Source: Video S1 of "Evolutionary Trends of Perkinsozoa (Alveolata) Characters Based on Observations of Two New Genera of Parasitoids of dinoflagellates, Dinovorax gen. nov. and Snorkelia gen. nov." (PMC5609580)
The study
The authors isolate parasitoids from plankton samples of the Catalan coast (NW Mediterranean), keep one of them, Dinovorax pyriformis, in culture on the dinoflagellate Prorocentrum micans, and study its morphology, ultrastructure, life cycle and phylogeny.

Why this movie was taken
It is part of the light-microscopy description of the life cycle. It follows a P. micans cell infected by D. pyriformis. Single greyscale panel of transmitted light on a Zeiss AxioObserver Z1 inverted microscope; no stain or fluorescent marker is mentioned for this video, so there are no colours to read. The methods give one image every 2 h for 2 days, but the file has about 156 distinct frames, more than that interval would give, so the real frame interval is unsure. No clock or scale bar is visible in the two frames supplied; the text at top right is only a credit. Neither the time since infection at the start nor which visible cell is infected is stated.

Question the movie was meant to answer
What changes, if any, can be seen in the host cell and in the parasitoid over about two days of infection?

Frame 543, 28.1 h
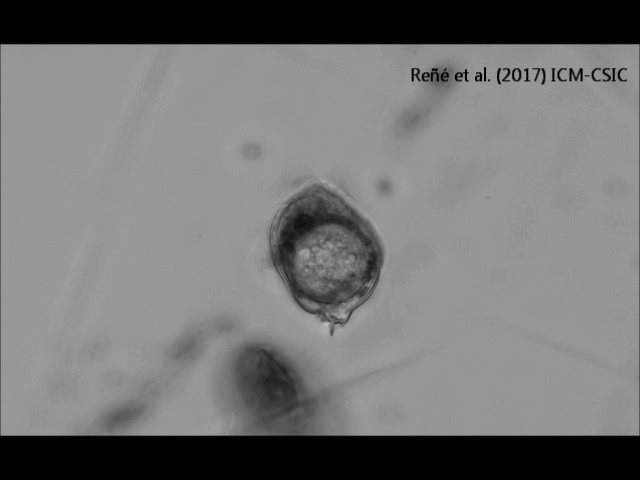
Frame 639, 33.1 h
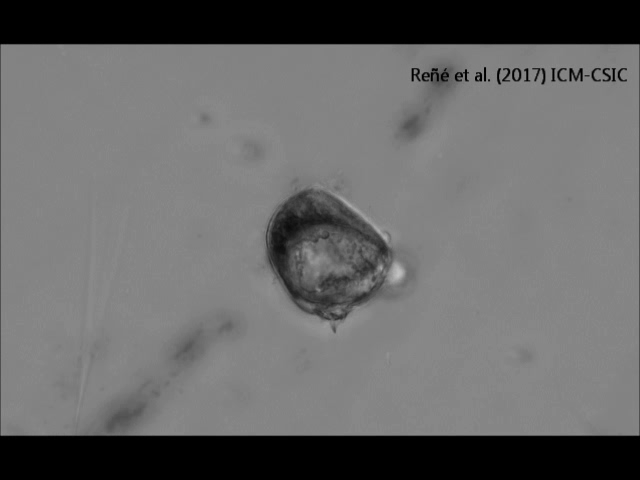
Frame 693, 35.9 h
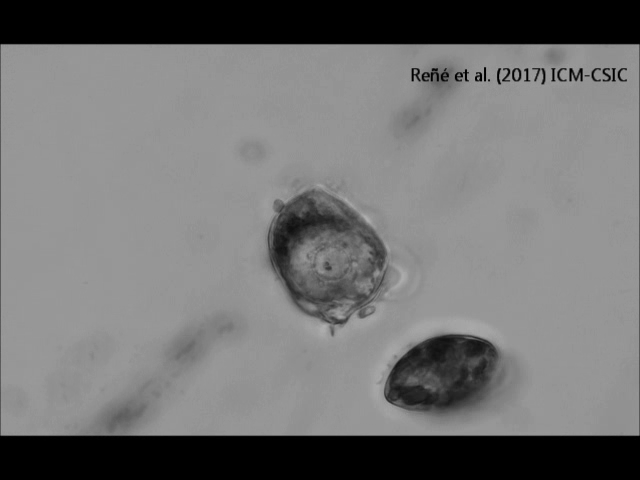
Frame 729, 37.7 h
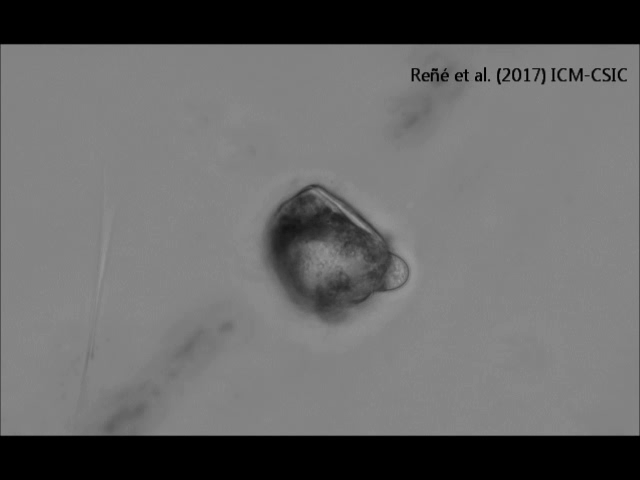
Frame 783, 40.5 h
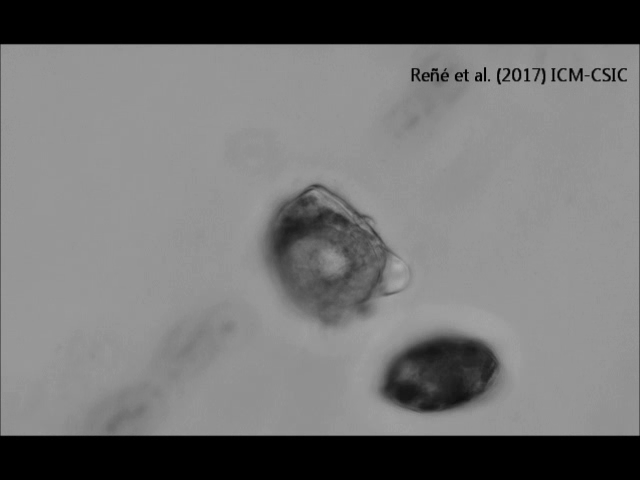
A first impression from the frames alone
The parasitoid's pale centre may act as a hydraulic motor: it opens before the dome appears and shrinks as the dome clears. Frames: a pale centre opens from about 31.0 h, the body broadens, the flank becomes angular, and the dome appears at about 32.5 h. At 34.6 h the dome loses its dense contents in the same step in which the pale centre begins to shrink and the body rounds up. Inference: water uptake into a central vacuole pushes the dome out. Later the vacuole's water passes to the space between cytoplasm and wall, so the cytoplasm withdraws while the outer shape holds. Established knowledge: in oomycete sporangia, vacuole fluid and turgor are lost around zoospore cleavage. A similar expulsion here, but before visible cleavage and tied to tube building, is not mentioned in the background.

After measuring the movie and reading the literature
Parasite's fluid centre swells, then collapses as tube empties
In the one infected alga filmed, the parasite's clear centre opens and swells before and during the growth of its exit tube, then shrinks in the same movie step in which the living cell pulls out of the tube; whether the centre pushes the tube out was not tested.

What cannot be tested comes first. This is one parasitoid cell in one movie. There is no osmotic treatment, membrane dye, true volume or second cell, and the only other movie starts too late. Cause and water route are therefore untested.

What is seen is solid for that cell. The file replays frames 621-710 as frames ~711-800 in another focal plane where the exit dome is sharp; background events match at lag 90 in 13 of 15 steps, with r = 0.97 for a passing swimmer. The nominal hours are thus wrong, but vacuole and dome can be read at the same time points.

The pale centre opens by frames 603-609. The body edge moves at 615-621 and the dome bulges at 627. The dome tip advances about 20 px and stops at 651. The centre grows from about 1100 to 1520 px by 657 and reads 1747 at 663. By 669 it is 1034 px, the dome has cleared, and a protoplast edge stands behind it while the dome wall does not move. The drop appears with all 18 threshold and smoothing settings, and is the largest proportional drop in 12. A granule ring in the first plane also shrinks.

Several measurements weaken the story. Frame 663 is dim and may be inflated; from 657 the drop is about one third, not two fifths. Continued growth after the dome stalls depends on threshold. First-plane half-maximum area rises at collapse, and silhouette area shows nothing. Before clearing, the dome is pale and granular, not dense.

A fluid compartment is the best reading: sharp boundary, shifting grains and a near-empty centre in electron micrographs. Its water could fill the gap left by the shrinking cell, on order-of-magnitude volumes. That it pushes the tube out is only permitted. The centre does open first, but the dome stops while the centre is large, and the paper describes a tube wall newly formed at a suture, so local wall building with a passive vacuole fits at least as well.

The source paper already reports the hyaline centre, the tube and retraction that empties it, and its stills show a large then smaller centre. The tube-less relative Maranthos also has a central vacuole and contracts from its wall before division, so retraction is probably a general prelude to zoospore formation. What remains new is the timing in one cell: opening before broadening and dome, collapse in the same step as withdrawal. Z-stacks and an osmotic shift before dome onset would decide between motor and filler.

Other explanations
(a) Passive space filler: local wall building or loosening plus general turgor, with the vacuole keeping pace. For: new tube wall at a suture; dome stalls while the centre is large; plant review favours wall loosening first (PMC7227418). Against: the centre opens 1-2 steps before the body broadens and ~4 before the dome. Unseen wall softening could still come first. ~0.55.
(b) Retraction is a general prelude to cleavage, not part of tube building. For: tube-less Maranthos nigrum has a central vacuole and its cytoplasm contracts from the wall before cytokinesis (PMC8375308). Compatible with the vacuole collapse; ~0.7 as context for the second half.
(c) Active contraction squeezes fluid out. Actomyosin drives membrane invagination in Sphaeroforma (PMC6855841). Untested here; ~0.3.
(d) Pale centre is unbounded cleared or storage material; the paper says 'hyaline amorphous material'. Against: sharp ring, shifting grains. ~0.15.
(e) Focus, brightness or display artefact. Against: two planes, stable debris, ~1 px drift, 18 settings. For: dim frame 663 enlarges the apparent drop. <0.05 for the whole event.
Rivals overlap, so these do not sum to one.

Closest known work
Nearest: PMC5609580 (source, opened). Same: hyaline centre, tube, then retraction that empties the tube, and stills with a large then smaller centre. New here: only the timing in one cell, i.e. opening before broadening and dome, and collapse in the same step as withdrawal.
PMC8375308 (opened): Maranthos nigrum, central vacuole and cytoplasm contracting from the wall before cytokinesis; no tube, no live timing.
PMC8667275 (opened): large vacuole or hyaline material is common in Parviluciferaceae; its own species lacks it.
PMC7398310 (opened): Perkinsus olseni discharge tube; no vacuole coupling in passages read.
PMC7227418 (opened): plant vacuole as leader or passive filler; vacuole volume falls ~80% within cell division.
PMC12818911 (opened): turgor in chytrid sporangia, contractile vacuoles in zoospores; no tube/vacuole collapse in passages read.
PMC6855841 (opened): actomyosin-driven cellularization.
PMC9500583 (opened): no sporangial vacuole-expulsion account found.
PMC4844282 (abstract only): plasmolysis driven mainly by the vacuole.
The oomycete turgor-loss precedent was not found in the searches and stays recalled knowledge.

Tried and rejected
Silhouette area: noise only (about 12,100-12,600 px in plane 1, apart from an outlier at 585 where a swimmer merges; 12,700-13,700 in plane 2), because host remains dominate. A first version failed by hole-filling across the frame border. Plane-1 threshold area does not follow the collapse because cytoplasm also pales after retraction; the ring was read by eye instead. Grain tracking by darkest pixel is only suggestive. My earlier statement that body broadening was already under way when the centre opened was wrong and is withdrawn: the edge moves 1-2 steps later. Focus, drift and exposure were examined and do not explain the event.

